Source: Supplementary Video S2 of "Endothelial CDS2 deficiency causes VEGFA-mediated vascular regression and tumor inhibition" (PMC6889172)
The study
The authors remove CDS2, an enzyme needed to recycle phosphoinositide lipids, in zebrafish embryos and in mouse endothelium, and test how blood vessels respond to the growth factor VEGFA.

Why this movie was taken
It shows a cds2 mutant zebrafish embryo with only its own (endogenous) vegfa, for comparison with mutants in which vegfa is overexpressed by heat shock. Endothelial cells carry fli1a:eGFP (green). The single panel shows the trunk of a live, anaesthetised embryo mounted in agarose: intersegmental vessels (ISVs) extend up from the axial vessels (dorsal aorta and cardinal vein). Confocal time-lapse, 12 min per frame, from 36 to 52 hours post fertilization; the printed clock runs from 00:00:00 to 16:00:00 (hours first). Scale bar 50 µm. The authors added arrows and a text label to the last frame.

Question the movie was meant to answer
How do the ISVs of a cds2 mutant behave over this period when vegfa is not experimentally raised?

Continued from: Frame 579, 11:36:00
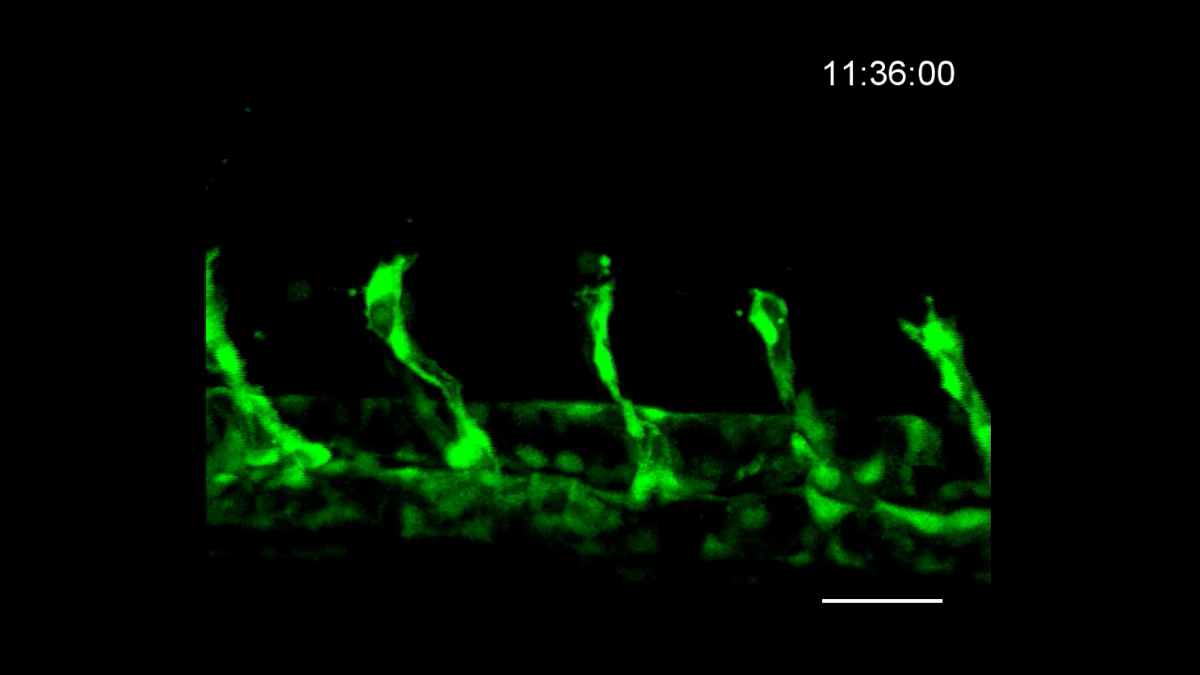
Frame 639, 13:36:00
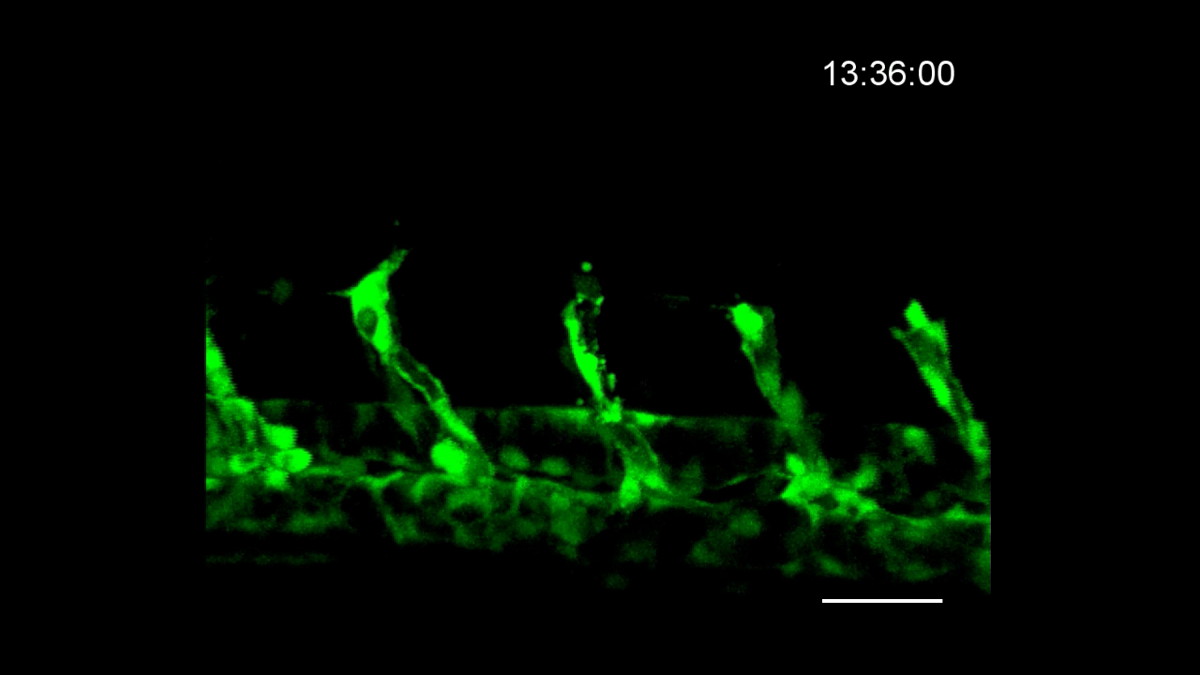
Failure has spread from tip into stalk in one ISV, while others are being reconnected at their bases. The third ISV's remaining stalk contracts into a broad wedge by 12:24–12:48, then one side breaks into beads by 13:36 while a smooth strip persists beside them. One of two neighbouring cells is probably dying by apoptosis, although GFP alone cannot prove it. Its ventral link instead widens into a pale, thin-walled band.

In the fourth ISV, a pale cell pushes up through the level of the aortic roof from about 11:36 and by 13:00 extends roughly 15 µm above it, overlapping the stalk that had ended short of the aorta. A cell from the aorta or a secondary sprout is probably being added. The tip cavity closes into a compact end, losing only a few micrometres, and the separated ventral cells form a joined cluster beside the vein.

The second ISV is the most stable: it extends dorsal and lateral tip processes, its slit-like root reopens into a tube held through 13:36, weakening my view of that lumen as unstable, and the pale band from the aorta now reaches its stalk.

The tallest ISV appears shorter, but leftward drift carries its slanted tip out of view, so regression is uncertain.

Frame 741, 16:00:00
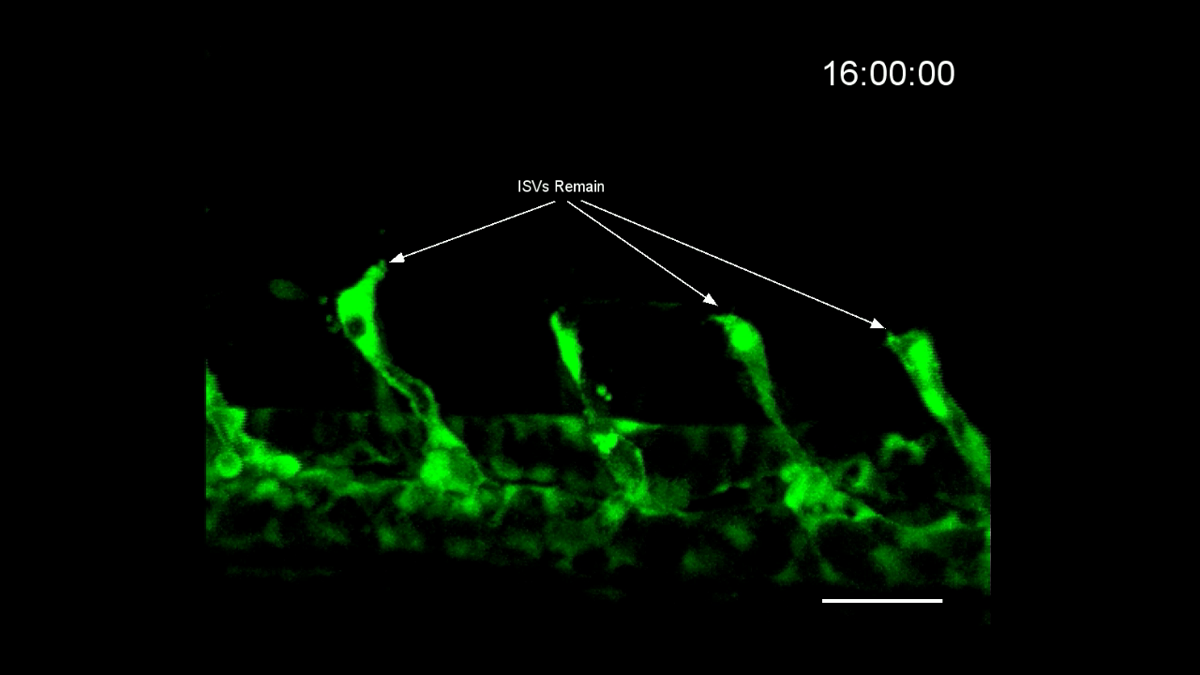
By 52 hpf, the mutant ISVs have settled into arrest rather than wholesale regression: several persist as short, blind sprouts, and no dorsal vessel joins them. The authors mark the second, fourth and edge ISVs as remaining, and their legend describes the remaining vessels as reaching the myoseptum, so the sprouts stop about where the horizontal myoseptum divides the trunk. The second and fourth change height by only a few micrometres, ending near 65 and 45 µm, although the second's lateral process breaks into beads by 15:12 and its root tube narrows, then reopens. The pale band between its stalk and the aorta persists. In the fourth, the added pale cell flattens into the stalk. The edge ISV shortens by roughly 10 µm as its slender tip is drawn into a compact end.

The third ISV sheds its dim remnant and most beads, leaving a smooth, spindle-shaped cell by 15:12, so part of this stalk outlived its dying neighbour. After 15:12 the cell's lower end thins to a faint strand, so its aortic connection is weakening.

Endogenous Vegfa probably demands little enough phosphoinositide for residual recycling to preserve some sprouts, but not sustain coordinated growth. Testing that needs the raised-vegfa comparison.

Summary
In zebrafish, Vegfa drives aortic endothelial cells to sprout between the somites. Its receptors consume PIP2, and CDS2 helps resynthesise it. In this mutant, sprouting had begun by 36 hpf, but growth was unequal: one ISV was about 97 µm tall to the base of its forked tip and its neighbours about 60 µm, with many blebs. From about 2 to 8 h, distal cells failed first. The tallest ISV's forked tip fragmented and its attached remnant shortened to about 40 µm, while other ISVs beaded and thinned but lost little height. From about 8 to 12 h, cells in the tallest and edge ISVs rounded, resolved into two bodies and spread again. The tallest regrew to about 65 µm, while the third lost its tip. The second ISV regained a pale connection to the aorta, and a pale cell joined the fourth ISV's base. By 16 h the second, fourth and edge ISVs remained as smoother, blind sprouts; the third was reduced to a spindle on a faint strand, and the tallest had drifted largely out of view. No dorsal vessel formed, while the aorta and vein stayed continuous. Residual recycling, perhaps through CDS1, probably maintained the survivors; this is a guess.

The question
With only endogenous vegfa, the mutant ISVs lose tip material, then mostly arrest as short sprouts. The second ISV dips by roughly 12 µm and recovers to near its starting height; the fourth falls from roughly 59 to 45 µm. The frames at 00:00, 07:36, 11:36 and 16:00 show this, and the authors' label "ISVs Remain" agrees; their legend says regression stopped around 52 hpf. In the companion raised-vegfa movie (Video S1), which starts later, at 52 hpf, most mutant ISVs shrink into or almost to the axial vessels within 20 h. In other work, CDS2-depleted cultured endothelial cells lost PIP2 when given VEGFA but not without it (PMC7058007), which fits the difference. The movie answers the question clearly for persistence without net growth in most sprouts, but only partly overall: it shows one embryo, the tallest ISV's fate is uncertain, and it has no wild-type control.

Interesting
Blebbing rises, then subsides. Free fragments roughly double by 4–8 h and then fall below the starting number, and most sprouts are smooth by 16:00, although the third beads again around 13:36. Vulnerable cells may have been lost while survivors adapted to low PIP2. I am fairly sure of the change but not of its cause. A PIP2 sensor with annexin V or a caspase reporter, plus low-light controls for phototoxicity, would test it.

Rounding is reversible, and probably mitotic. The edge ISV's cell is compact at 07:36 and resolves into two bodies by 09:36. The tallest ISV's cell rounds at 08:12 as its cavity vanishes, becomes bilobed, and separates into two by 09:12. Dividing cells in normal ISVs also round and can collapse their lumens (PMC4610218). I favour mitosis in both, which would mean mutant cells still cycle, but two neighbouring cells contracting together is possible. A nuclear or histone reporter would decide.

Blind sprouts hollow out and rewire their bases. The second ISV's root to the aorta is lost by about 06:00, its venous-side link becomes thin-walled, and a pale aortic band returns after about 09:00. The thin-walled link is probably a lumen; the tip spaces may be vacuoles, since bright bodies inside them disappeared. Confidence is moderate for the link and low for the tip. Microangiography, a red-cell reporter, and junction and lysosome markers would distinguish these and show whether flow stabilises surviving ISVs.

